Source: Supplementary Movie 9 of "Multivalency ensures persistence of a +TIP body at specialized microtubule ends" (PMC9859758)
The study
The authors examine how Kar9, a protein found at the plus-ends of cytoplasmic microtubules, interacts with itself and with its partners Bim1 and Bik1. They use purified proteins and live Saccharomyces cerevisiae cells, including mutants.

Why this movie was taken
It belongs to the live-cell imaging of Kar9 behaviour over time. Kar9-mNeonGreen is green; Spc42-mCherry, marking the spindle pole bodies, is magenta; overlap looks white. Microtubules themselves are not labelled. The genotype of this cell is not stated with the movie; it is probably wild type for Kar9. For this type of experiment the methods give wide-field imaging at 25 °C, both colours acquired simultaneously, 17 planes 0.3 µm apart shown as maximum projections, and 50 time points 3.5 s apart (about 3 min). The file has more frames than time points, so images repeat. Single panel, with no clock or scale bar seen in the first and last frames.

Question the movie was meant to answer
How do the number, position and brightness of Kar9 signals change over time in a living cell?

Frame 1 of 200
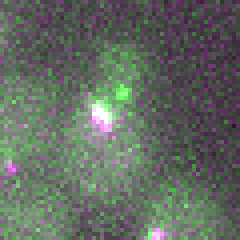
In budding yeast the nucleus stays closed through mitosis, and the spindle pole bodies (SPBs) embedded in its envelope nucleate spindle microtubules inside and cytoplasmic microtubules outside. From other work, Kar9 rides cytoplasmic plus-ends through Bim1 (the yeast EB1) and Bik1 (the CLIP-170 relative) and recruits the myosin Myo2, which walks along actin cables and pulls the microtubule tip into the bud. This positions the spindle near the bud neck and aligns it with the mother–bud axis, normally with most Kar9 on microtubules from one pole, usually the older. Kar9 and its partners also bind one another through many weak contacts, so the movie asks whether Kar9 stays gathered in a few bodies, and whether these move, merge, split or fade.

Here the central cell holds two Kar9 foci above a dim, probably cytosolic pool. The stronger focus overlaps Spc42 on one side of the pole signal, so Kar9 sits at the SPB or on a very short microtubule. The weaker focus lies apart from Spc42, toward the narrower part of the cell, probably the bud, as expected for Kar9 on a plus-end. The elongated Spc42 signal could be two close SPBs of a short spindle, but they are not resolved.

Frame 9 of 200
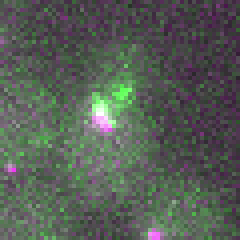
Kar9 stays gathered in two bodies over these two time points (about 7 s, as each image repeats four times), with little change in where they sit. The pole-side body keeps its peak in the same place on the bud-facing edge of Spc42. It seems to overlap the pole less, but both signals dim here from display saturation, so the fading overlap need not mean that Kar9 left the pole or that its microtubule grew outward. A weaker Kar9 limb lies on the other end of the Spc42 signal, away from the bud, so Kar9 may not yet be confined to one pole of the short spindle.

The bud-side focus keeps about the same distance from the pole, so its microtubule shows no clear net growth or shrinkage. This focus has become broader and elongated, with faint Kar9 between it and the pole. That could be Kar9 spread along the shaft, a second tip nearby, or tip movement while the z-planes were collected.

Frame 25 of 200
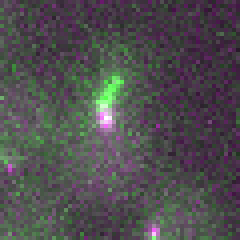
Kar9's two bodies join into one continuous streak over about 14 s, with most of the change in the last two time points. The bud-side focus narrows, a Kar9 bridge forms, and the signal now runs almost straight from the SPB toward the probable bud. The far end swings about 25° toward the pole-side focus while staying about as far from Spc42, so its microtubule probably pivoted at the pole with little net length change. Two Kar9-carrying microtubules may have swung together and bundled, or simply overlap in projection; Kar9 spreading along one shaft would look similar. True fusion of the two bodies is not shown.

The tilted, elongated Spc42 signal also becomes compact and lines up with the streak, perhaps because a short spindle turned with its microtubules, possibly out of plane. Faint Kar9 persists toward the end of Spc42 farthest from the bud, so the pole there may still carry a little Kar9, or some may lie along the spindle.

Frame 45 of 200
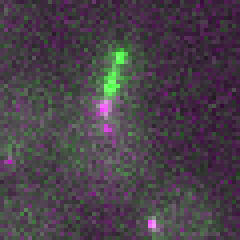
The two SPBs of a short spindle come into view within the first 3.5–7 s, and most Kar9 is on microtubules of the bud-side one. Spc42 resolves into a brighter bud-side spot and a weaker one farther from the bud, supporting the earlier guess that the compact signal was a spindle tilted out of plane. Kar9's reach increases by at least 40%, mostly in one 3.5 s step as the poles begin to separate, then broadly holds, so the tip now lies well inside the narrower lobe, probably the bud. Spindle and microtubule probably turned into the image plane together, though growth or transport of the tip into the bud is also possible.

The Kar9 streak breaks up almost at once, passes through about three foci, and ends as a tip focus plus a larger body near the pole, apparently formed as inner foci merged. The inner body's brief sideways offset favours a second, shorter microtubule, so the streak was not lasting fusion. A faint Kar9 focus between the poles, toward the far one, outlasts their separation by about 10 s and then disappears, so exclusion of Kar9 from that side becomes clear only now. Neighbouring SPBs shift much as the bud-side pole does, so drift explains most of the pole's small budward movement, but not the tip's much larger one.

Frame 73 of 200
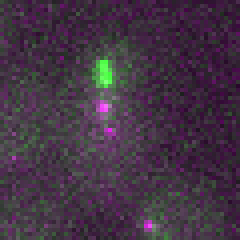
The Kar9-carrying microtubule first reaches farther into the bud, then shortens back onto the inner body, leaving one elongated Kar9 body. The tip focus moves about a fifth farther from the bud-side pole in some 10 s, to nearly three pole spacings away and close to the far end of the bud's Kar9 haze. It then retreats by roughly 30–40% over the next 14 s, while the inner body drifts modestly outward. This is probably depolymerisation, perhaps after the tip met the bud cortex, with Kar9 retained at the shrinking plus-end; tilting out of focus could contribute. Many weak contacts among Kar9, Bim1 and Bik1 could hold such a body together. Overlap of two microtubule tips would look the same, and the body is still nearly twice as long as wide, so fusion is again unproven. The inner body also re-splits briefly, so its earlier merging was not stable.

The microtubule pivots by about 20°, and the spindle axis turns the same way by less, suggesting mechanical coupling through the pole. The bud-side pole hardly moves relative to the neighbouring SPB, so shrinkage produces no clear pull on the spindle. Pole spacing changes little, and Kar9 stays on one side.

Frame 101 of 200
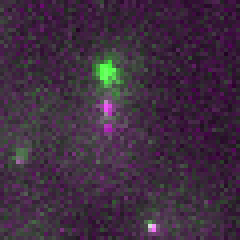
The Kar9-bearing microtubule swings to one side, shortens and returns, while its Kar9 stays in one dominant body for about 25 s. Kar9 moves laterally about 30° around the bud-side pole in 10 s. It ends up roughly a quarter closer to the pole, then regains most of that distance as it swings back, largely in the last 7 s. Kar9 probably stayed at a plus-end that shrank and regrew, although out-of-plane tilt would look similar. Its persistence and travel as a unit favour one body or tightly bundled tips over chance overlap. At the end it broadens, with a dim tail toward the pole.

The spindle axis turns opposite to the microtubule as the two diverge, then both straighten into line. This argues against the rigid coupling suggested earlier and fits a flexible attachment at the pole. Myo2 tension could straighten such a hinge, but pole spacing holds and no clear budward pull is seen. Kar9 asymmetry persists. Kar9 also brightens beside a neighbouring cell's SPB, by recruitment or by coming into focus.

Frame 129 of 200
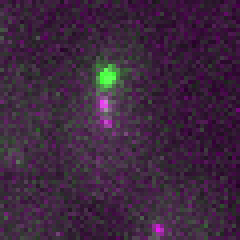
Kar9 stays in one dominant body on the bud-side pole's microtubule for another 25 s or so, then moves inward. After a brief sideways swing, it holds its distance from that pole for about 10 s. It then comes roughly a fifth closer, mostly within one 3.5 s step, and stays there. The dim tail toward the pole disappears, so that broadening was not a lasting split.

The two Spc42 spots draw together by a similar fraction in the same step. The simplest reading is that spindle and microtubule tilted together out of the image plane, the reverse of their earlier turn into it. Depolymerisation with Kar9 retained at the tip remains possible. Kar9 moves toward the pole while the pole barely moves, so no budward pull is evident, and the far pole still lacks a distinct Kar9 focus.

In the lower neighbouring cell, Kar9 fades beside an SPB that remains clear, suggesting loss or movement away. In the other neighbour, Kar9 and Spc42 both fade, so focus may explain its earlier brightening too.

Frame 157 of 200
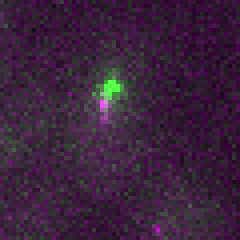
The Kar9-carrying microtubule probably grows, then shortens until its plus-end lies close to the pole, with Kar9 keeping one dominant body throughout. Kar9 moves almost half as far again from the bud-side SPB in about 7 s, then comes back to roughly half that peak distance over the next 7–10 s. Pole spacing hardly changes during this cycle, so tilting of the whole spindle cannot explain it, although the microtubule could still tilt alone. Kar9 retained on a growing and then shrinking tip fits best.

The short microtubule then swings sideways to about 45°, where Kar9 stretches toward the pole, and partly returns as Kar9 draws closer still. Over these last 7 s the two Spc42 spots also draw together by about a fifth, so a spindle tilting out of plane could account for much of this final approach. Kar9 ends with an inner part overlapping Spc42, which could be Kar9 along the lattice, a second short microtubule or simple optical overlap.

The spindle axis again turns opposite to the microtubule during the outward phase, supporting a flexible pole attachment. Relative to the neighbouring SPB, the bud-side pole is not clearly pulled budward. Kar9 asymmetry persists.

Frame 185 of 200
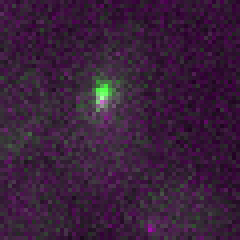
The Kar9-carrying microtubule stays very short and probably shortens a little more, with Kar9 held in one dominant body for another 25 s or so. Kar9 moves roughly a third closer to the bud-side SPB, mostly in the first 7–10 s. It then keeps about the same distance while its direction swings irregularly, and draws in again at the end, to about half its starting distance, as it swings into line with the pole. Depolymerisation with Kar9 retained at the tip remains a likely explanation. Tilting is hard to exclude, because the far pole's Spc42 weakens until it is only marginally resolved and its spacing can no longer be trusted.

Kar9 ends overlapping the bud-side SPB, with a faint extension just past it. At this distance optics cannot separate Kar9 at the pole from Kar9 on a very short microtubule, so this does not show transfer to the far pole, which still has no distinct Kar9 focus.

The bud-side pole shows no clear net budward movement, so the microtubule probably pivots without sustained pulling.

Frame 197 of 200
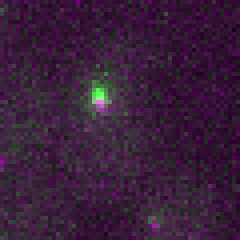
Kar9 ends the movie in one compact body close beside the bud-side SPB, probably on a very short microtubule that is neither growing out nor disappearing. Kar9 first overlaps Spc42 more closely, then over the next two time points the signals separate again, with little net change in spacing. A distance this near the optical limit cannot show whether the tip shrank and regrew. The faint Kar9 extension past the pole lingers along its side and is nearly gone at the end, so it gives no evidence of transfer to the far pole.

The Spc42 signal becomes compact and brighter, and the far pole is no longer resolved, leaving only a slight tail. The spindle probably tilted out of the image plane, as it seemed to near the start; true pole convergence is less likely. This weakens any attempt to read microtubule length from the projection. The SPB signal moves, if anything, slightly away from the bud, so there is still no sign of a productive Myo2 pull.

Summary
Kar9 marks cytoplasmic microtubule tips that, in other work, Myo2 pulls along actin to orient the spindle. In this cell, Kar9 starts as two bodies, one at the SPB and one toward the probable bud, and links into a streak by about 21 s. At about 25–28 s the spindle turns or tilts so that both SPBs resolve, and the streak breaks into about three foci, then by 35–38 s a tip body and an inner body on the bud-side pole's microtubules. The tip reaches close to the bud's far end (about 49 s), then retreats onto the inner body, leaving one dominant body by about 63 s, which lasts to the end. This body swings around the pole (63–88 s), moves inward (by 112 s), then out and back (112–137 s). It ends close beside the SPB (161–172 s). Probably, Kar9 stays at a plus-end that grows and shrinks, although microtubules are unlabelled and tilt contributes, especially late, when the poles draw together in projection. A faint Kar9 focus toward the far pole disappears by about 35 s; after that the far pole has no distinct focus, and no clear, sustained budward pull appears.

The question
The movie answers this partly. Number: Kar9 goes from two bodies (frame 1) to a streak (frame 25), about three foci and then two (by frame 45), and one dominant body (frames 73–197), with brief broadening, tails or re-splitting. Position: after early faint signal near the far pole, Kar9 stays on the bud-side pole's side, reaching farthest into the bud at about frame 57, then returning close to Spc42 (frames 157, 197). Brightness is answered least. The diffuse haze falls about fourfold, mostly in the first 80 s, while the combined signal of the Kar9 bodies stays roughly steady from about 35 to 80 s and falls later. Their brightest parts are clipped throughout, and bleaching and focus are uncontrolled, so gain or loss of molecules cannot be read. Merging is suggested by persistence, yet projection cannot separate true fusion from bundled tips.

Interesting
First, one Kar9 body apparently survives tip growth and shrinkage (frames 129–157). It could be a cohesive assembly that holds on to a depolymerising end. In the study's wild-type tracking movie a Kar9 body likewise nears the SPB while staying prominent, whereas in the kar9-αβγ− bik1Δ movie the focus dims, as expected if multivalent contacts hold it together; these are single cells. Confidence is moderate. Labelled tubulin, three-dimensional tracking and more cells of each Kar9 mutant would test this, and photobleaching half the body would show whether its molecules mix or exchange.

Second, the spindle axis sometimes turns opposite to the microtubule (before frame 101 and again before frame 157), after turning with it earlier. The cytoplasmic microtubule may be hinged at the SPB and only transmit force when taut. Confidence is low to moderate, because spindle tilt distorts angles and both angles share the bud-side pole, so an error in its position alone turns them in opposite directions. Three-dimensional angle correlations, with and without Myo2 binding or actin cables, would test this.

Third, Kar9 reaches deep into the probable bud without clearly drawing the pole after it. Myo2 may be engaged intermittently, or the pull may be balanced by resistance. Confidence is low in a three-minute movie with no bud-neck marker. Imaging Myo2, the cell outline and both SPBs for longer would help.

